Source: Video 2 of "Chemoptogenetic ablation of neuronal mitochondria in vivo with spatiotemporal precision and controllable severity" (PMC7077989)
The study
The authors made transgenic zebrafish (NeuMitoFAP, labelled "MitoFAP") with the protein dL5 in neuronal mitochondria. With the added chemical MG2I bound and far-red light (about 661 nm), dL5 is designed to produce singlet oxygen there. They test what this does to the larvae.

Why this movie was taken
It looks at blood flow and the heart in 5-day-old larvae of the light-exposed group and its controls. Phase contrast, greyscale; no fluorescent marker is shown. Three parts: (i) blood vessels in four panels; (ii) a higher-power view of one larva given transgene, MG2I and light, with anatomical labels; (iii) the heart in the same four panels. Panels: top left, MitoFAP + MG2I + 60 J/cm2 light; top right, MitoFAP + light, no chemical; bottom left, MitoFAP + MG2I, no light; bottom right, no transgene, MG2I + light. Rostral is left in (i) and (ii). No clock or scale bar is visible in the frames supplied; frame interval and exact time after light are not stated.

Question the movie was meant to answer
Do blood circulation and heartbeat differ between the four groups?

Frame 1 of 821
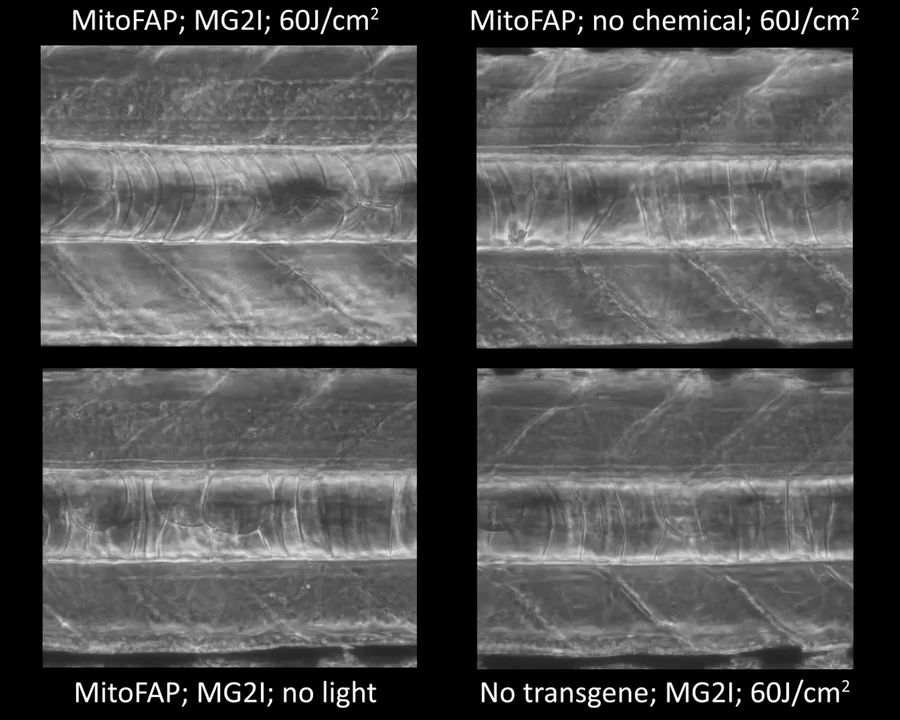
Each panel shows the trunk or tail of a living 5-day larva, transparent enough for phase contrast to reveal its tissues without a label. The notochord runs through the middle as a stiff rod, its large vacuolated cells pressed against one another so that their borders cross it as curved lines. The spinal cord lies above it, and segmented muscle flanks both, its oblique boundaries meeting in chevrons that point toward the head. In larvae of this age the heart normally drives nucleated red cells tailward through the dorsal aorta, just beneath the notochord; intersegmental vessels along the muscle boundaries supply the trunk, and veins below the aorta return blood to the heart.

The experiment asks whether singlet oxygen made in neuronal mitochondria disturbs this circulation. The dL5 sits in neurons, so any effect on heart or vessels would probably be indirect. Each control lacks the chemical, the light or the transgene.

At this moment all four larvae keep an intact notochord and ordered muscle segments, so the trunk has not grossly broken down. The spinal cord looks grainier in the fully treated larva, but the no-light control shows some of this too, so focus or individual variation could explain it. One still frame cannot tell moving blood from stalled blood; the comparison needs the red cells followed over time.

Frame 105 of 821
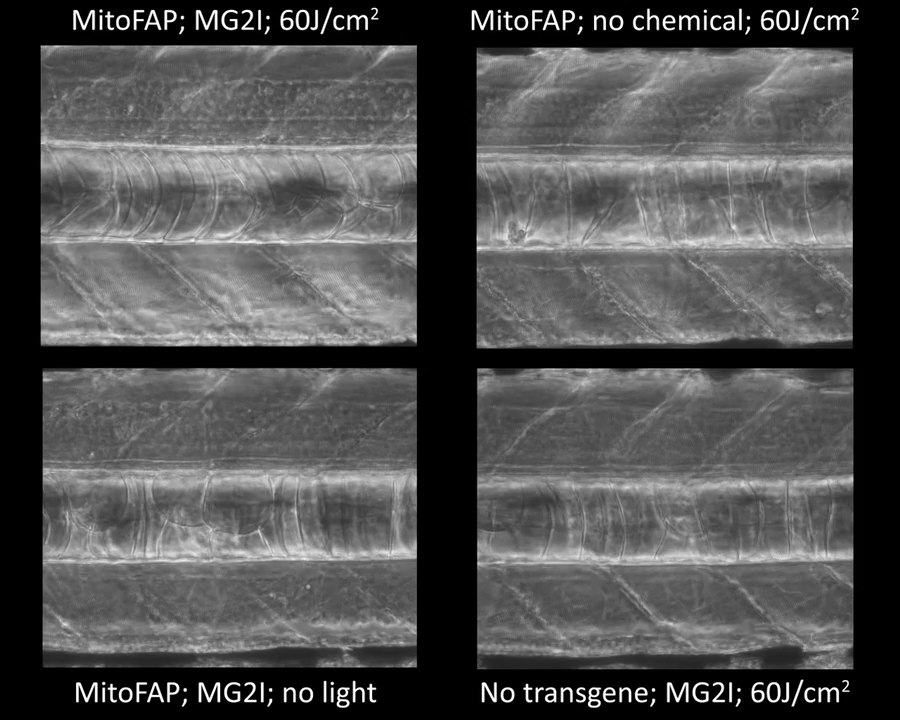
Blood circulates in all four larvae, including the fully treated one. Red cells pass as fine, short-lived streaks in the deep axial vessels and can be followed as small dark bodies in the thin intersegmental vessels, while the notochord cell borders and muscle boundaries stay in place. In the three controls the streaks just beneath the notochord move tailward, as expected of the dorsal aorta, and those near the ventral edge move headward, as expected of the vein returning blood to the heart.

The treated larva's ventral streaks also move headward, so its venous return has not stalled. Its aorta is harder to read because sharp muscle overlies it. In at least one intersegmental vessel of every group the cells descend toward the ventral vein; in other work about half of these vessels become veins (PMC6737902), and these are probably such veins.

None of the larvae twitches, probably because they are anaesthetised or mounted. The grains in the treated spinal cord stay put, so they belong to the tissue; whether they reflect neuronal damage remains open.

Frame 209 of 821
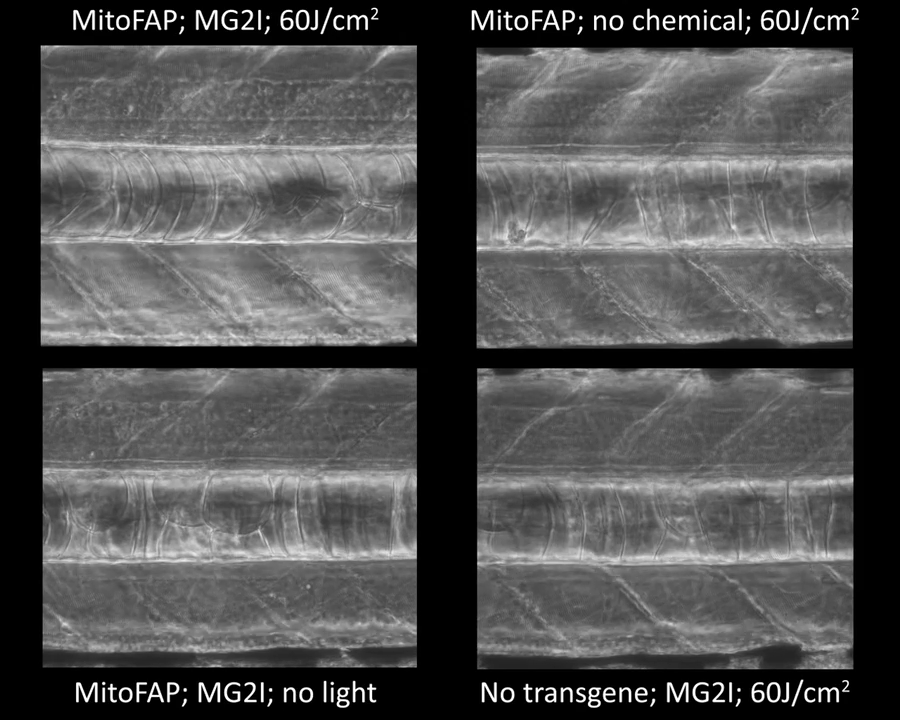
Circulation continues in all four larvae with no lasting change. The vein beneath the muscle still carries streaks of red cells headward in every group, and the controls' dorsal aorta still carries them tailward. Red cells keep descending one after another through intersegmental vessels, so the small vessels are perfused as well as the large ones.

The treated larva's venous streaks cover about twice the distance between frames that the controls' do. This is the opposite of slowing, but one larva per group and possible differences in vessel width, depth or level along the trunk forbid reading it as an effect of singlet oxygen. In the no-chemical larva, cells creep more slowly through some intersegmental vessels, which shows how much flow varies from vessel to vessel.

Notochord cells, muscle boundaries and the grains in the treated spinal cord hold their places, and no trunk contracts or visibly degenerates. Fine cross-striations, probably sarcomeres, are sharp in the treated ventral muscle, so its deeper aorta is blurred even though blood is passing in the vein.

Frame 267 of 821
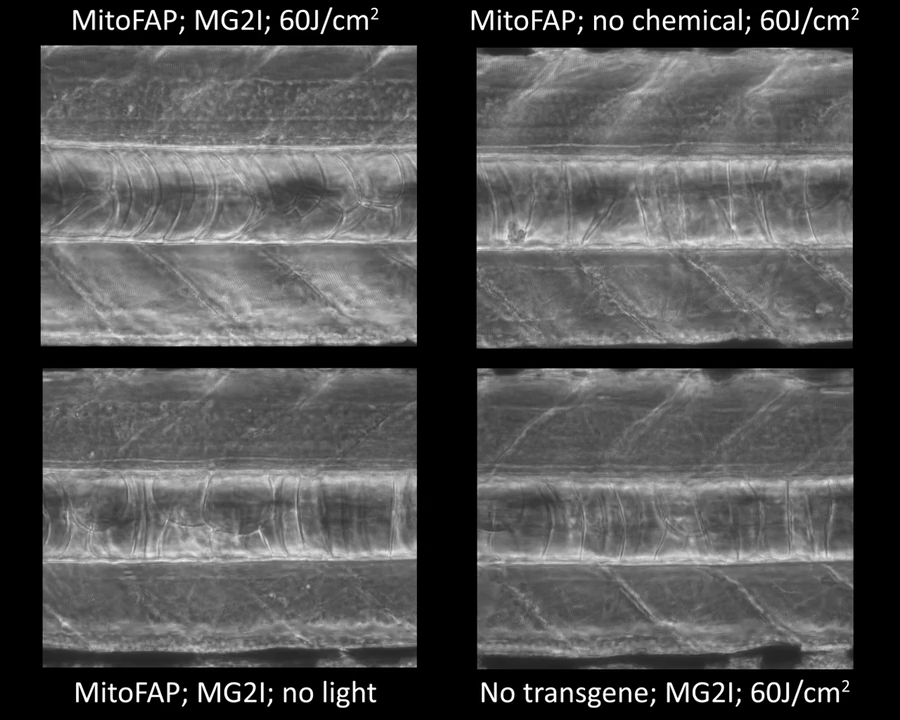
The hearts of all four larvae are still driving blood through their trunks. Texture in the dorsal aorta changes in pulses, as it would if each beat pushed a fresh slug of red cells past. Across the vessel view so far, the pulse returns about every 11 frames in the fully treated larva and every 12 in each control, so the treated larva shows no sign of a slower beat.

The streaks in the ventral vein continue headward in every group. Those in the controls' aorta continue tailward, and intersegmental vessels in all four larvae still carry single cells down toward the vein. Circulation therefore continues without dL5, without MG2I and without light, and also when all three are combined.

The treated larva's aorta remains blurred behind sharply striated muscle, so the direction of flow there is not clear at this magnification, but its pulse is. Trunk structure has not changed in any group.

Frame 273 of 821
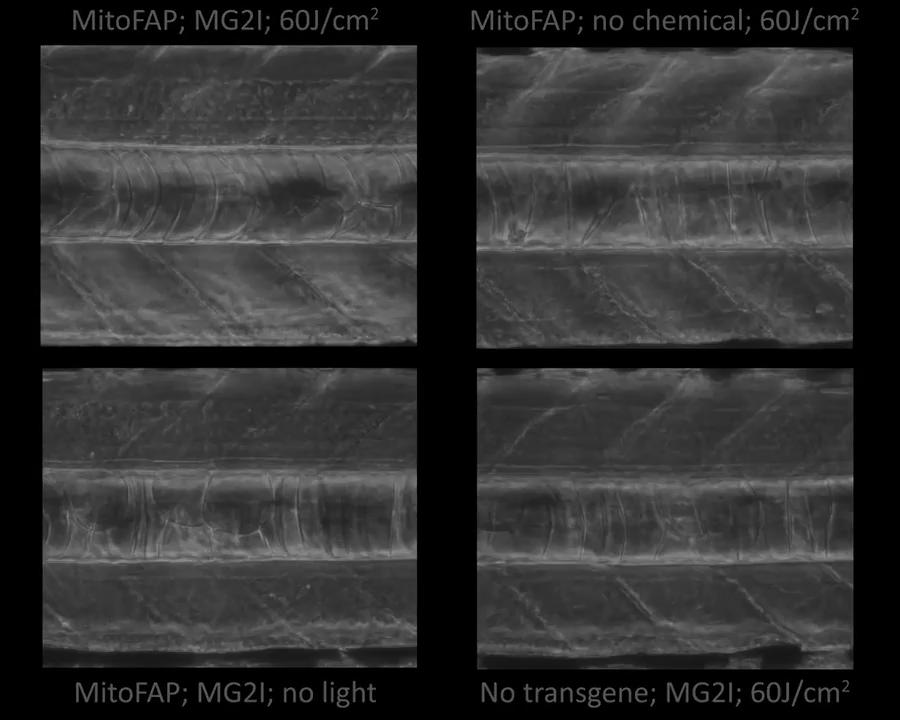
The four larvae show no biological change. Notochord cell borders, muscle boundaries and the grains in the treated spinal cord all keep their places while the whole picture, captions included, darkens together; this is an editing fade, not tissue losing contrast or dying. Even so, texture in the ventral vein is still replaced from frame to frame more than in the notochord in all four larvae, most clearly in the treated, no-light and no-transgene larvae, so blood has not stopped with the fade.

The vessel comparison therefore closes with a clear answer: every group has circulating blood. The treated larva's venous return, small-vessel flow and aortic pulse all match a working circulation, and nothing suggests arrest or slowing. The heart itself should show the same rhythm if this reading is right.

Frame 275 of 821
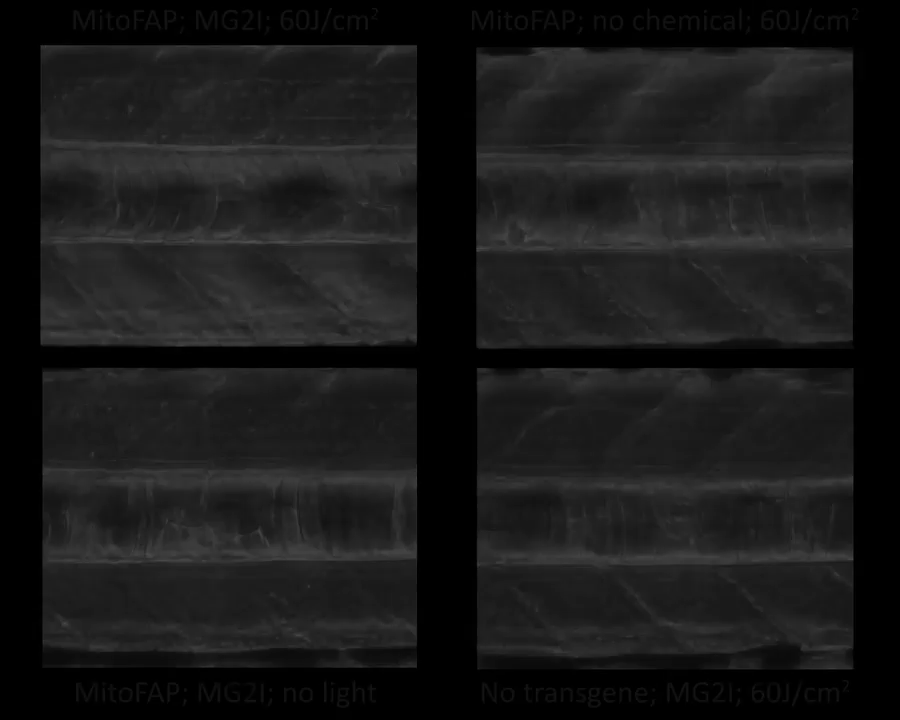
The four larvae show no biological change across these two frames. The notochord sheath, the surviving traces of its vacuolated cell borders and the oblique muscle boundaries all stay where they were, so no trunk contracts, twitches or shifts. The loss of notochord cell borders and of the grains in the treated spinal cord happens in every group at once and together with the captions, so it is the continuing fade and not cells collapsing or neurons clearing.

The fade now blurs texture as fine as a red cell, so two frames this dim show neither the direction nor the speed of flow. They also give no sign that it has stopped: the circulation seen in all four larvae before the fade, the treated one included, remains the reading for this view.

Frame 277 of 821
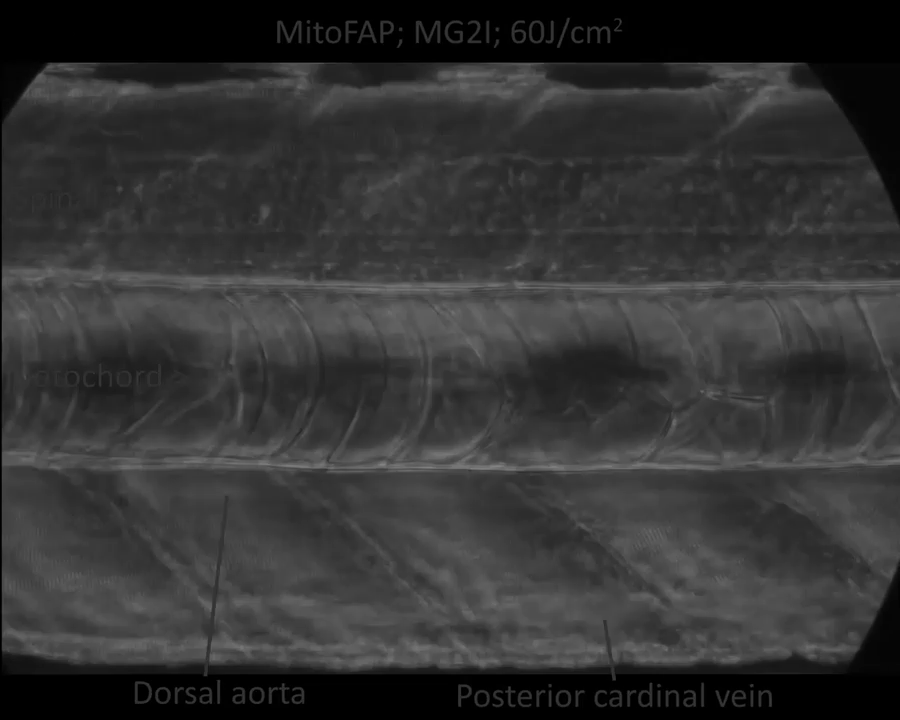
The movie has cut to a single fully treated larva at higher power, so the difference from the previous frame is not a biological change. It is the same stretch of trunk as in the four-panel view, enlarged about twofold, so it offers finer detail but not a second animal. Its notochord still looks mechanically sound: vacuolated cells fill a straight, unbroken sheath, their borders bowing across it, and fine striations in the ventral muscle suggest ordered sarcomeres. Damage from singlet oxygen, if present, has therefore not dissolved these non-neuronal tissues.

The spinal cord contains many small rounded grains along its length. They could be swollen or dying neurons or simply normal cell bodies, and this view has no control.

The labels place the dorsal aorta just under the notochord and the posterior cardinal vein near the ventral edge, which fits the tailward and headward flow seen in those positions in the controls and the headward venous flow seen in the treated larva.

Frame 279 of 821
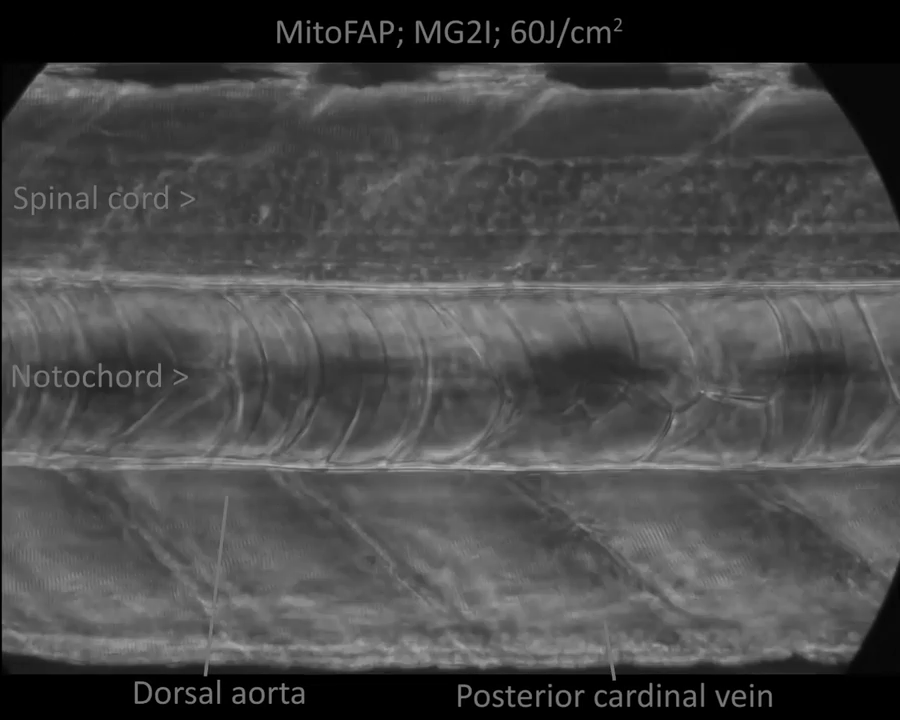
Blood is still moving in the treated larva's posterior cardinal vein. Once the brightening of the fade-in is allowed for, texture along the vein changes over these two frames several times more than the ventral muscle or the notochord does. Red cells being carried along would replace that texture, whereas a stalled column would keep it. Two frames do not give the direction.

The most distinct dark rounded shape stays in place, but it lies in the muscle above the vein, so it is probably a pigment cell or other fixed tissue and says nothing about flow. The clearer notochord cell borders, spinal cord grains and muscle striations come with the fade-in and are not a recovery of the tissue. The striations now read as regular fine banding next to a muscle boundary, which strengthens the case for ordered sarcomeres. The small rounded grains fill the labelled spinal cord and hold position; whether they are damaged neurons remains open.

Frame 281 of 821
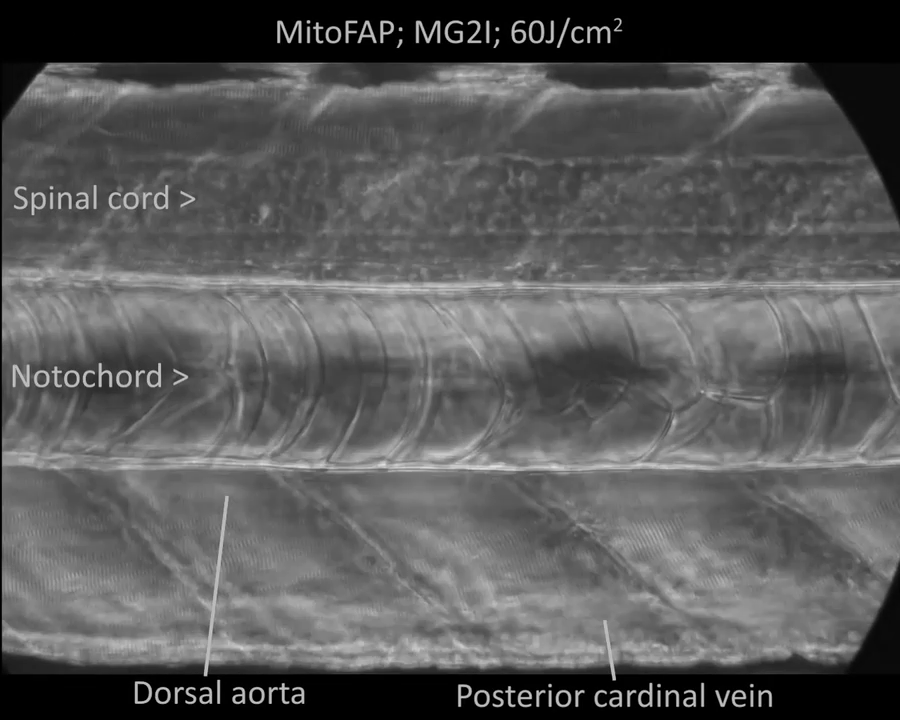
Blood keeps moving through the treated larva's posterior cardinal vein: pale and dark streaks along it are replaced between these two frames, while the muscle above them barely changes. Stalled red cells would have kept their pattern. The fade-in is finishing, so the sharper tissue is not a recovery.

Fine sarcomere-like banding is now clear in ventral muscle on both sides of a muscle boundary and also faintly above the spinal cord, so ordered contractile structure persists in both dorsal and ventral muscle. Nothing in this muscle contracts, but anaesthesia or mounting could explain that. Because the banded muscle is sharp, the dorsal aorta behind it is blurred, and its smooth look says nothing against flow. The ring-like dark body beside a muscle boundary stays put, as fixed tissue above the vein would.

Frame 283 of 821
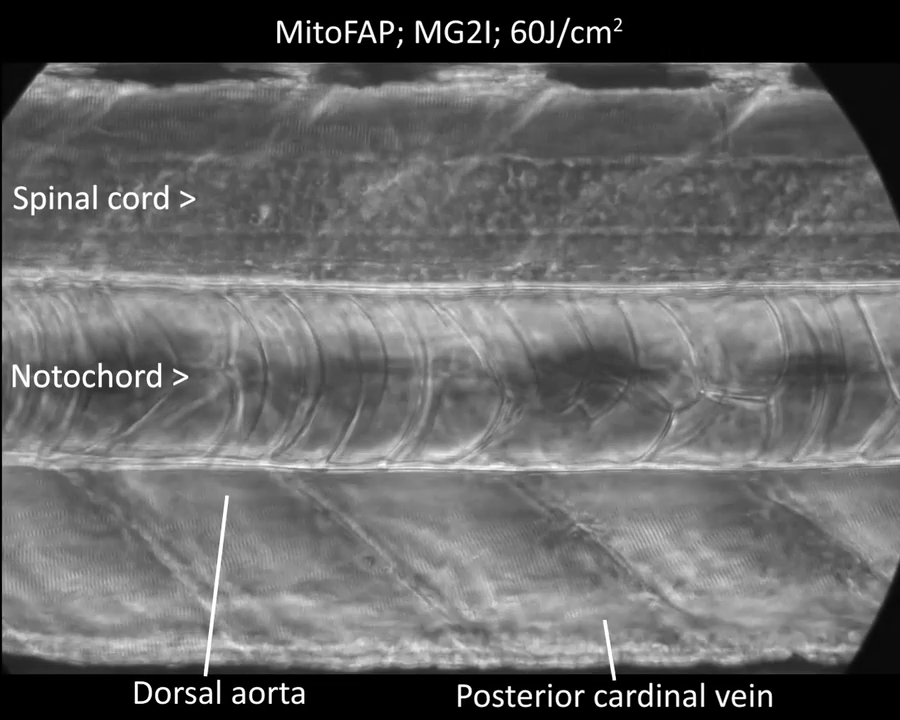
The treated larva's vein still carries blood. Streaks along the posterior cardinal vein are again replaced between these frames, and the change is confined to the vein: notochord cell borders, spinal cord grains and muscle boundaries all hold position. The slight gain in tissue detail comes with the last of the fade-in.

Sarcomere-like banding now extends through much of the ventral muscle and appears faintly right beside the tip of the posterior cardinal vein label. Muscle therefore probably overlies at least part of the vein in the sharp plane, with the vessel deeper. This explains why the blood appears as soft moving streaks and not as separate red cells. The ring-like body by the muscle boundary is unmoved, as fixed tissue would be.

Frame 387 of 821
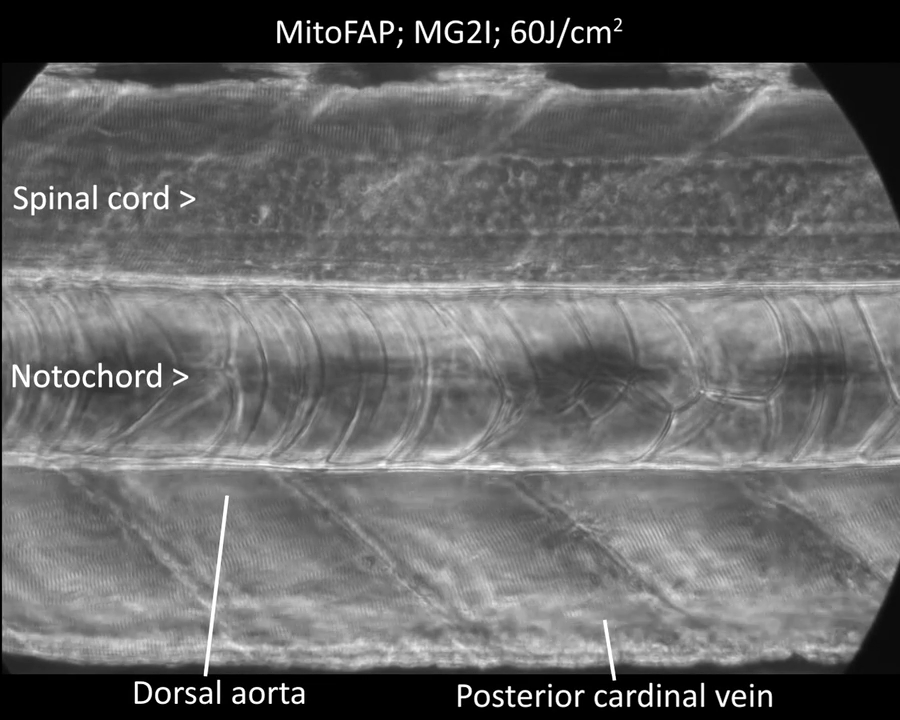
Blood is flowing through the fully treated larva's trunk in an orderly circuit. Streaks along the posterior cardinal vein move headward, as returning blood should, while the notochord cell borders, muscle boundaries and sarcomere banding stay in place. In an intersegmental vessel near the head end of the view, individual dark red cells descend one after another past the notochord to the vein, so this is probably an intersegmental vein. Fainter streaks beneath the notochord tend to move tailward, as in an aorta, but the muscle in focus makes that direction less certain.

An aorta, small vessels and a vein that are all perfused require a beating heart, so any neuronal damage has not abolished pumping. A whole-body shift would have moved the notochord too. The spinal cord grains hold position, and the muscle does not contract. Without a control at this power, the view shows that blood flows but not how its speed compares.

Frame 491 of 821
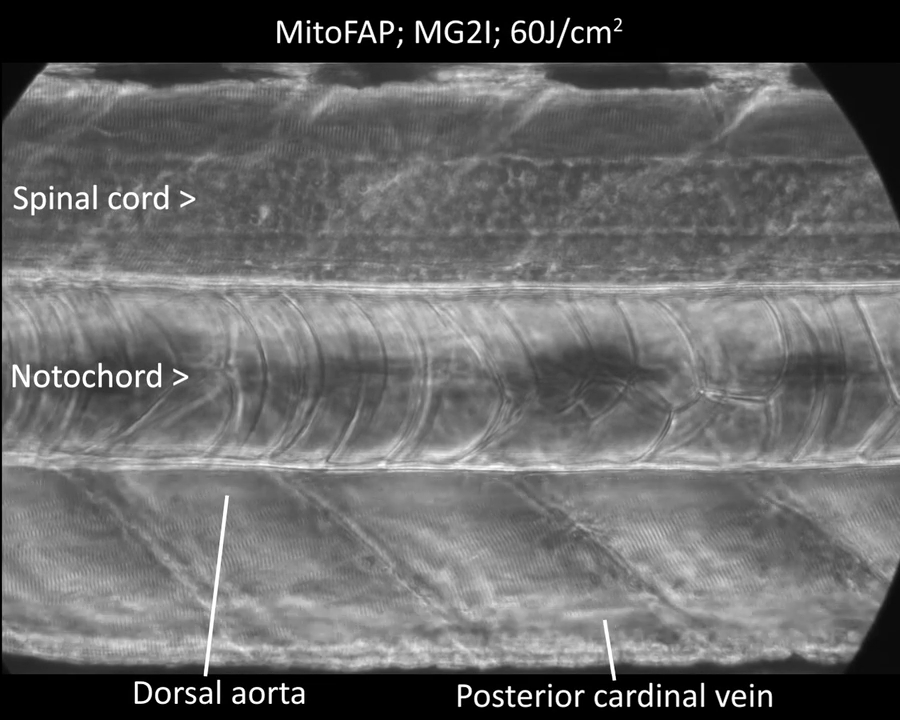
Blood continues to flow headward through the treated larva's posterior cardinal vein. Pale and dark streaks lying lengthwise along the labelled vein travel toward the head, while the notochord cell borders and sarcomere banding just above them stay in register. Red cells blurred by their own movement along a vessel would leave such streaks, whereas a pulsing of the whole ventral tissue should also displace the banded muscle.

Fainter streaks beneath the notochord run the other way, tailward, which fits the dorsal aorta. Small dark bodies also keep passing down a narrow vessel that crosses the spinal cord and notochord near a muscle boundary; they are red cells draining through an intersegmental vessel into the vein. Flow has therefore neither stopped nor reversed. The spinal cord grains again hold position, and no muscle contraction is visible.

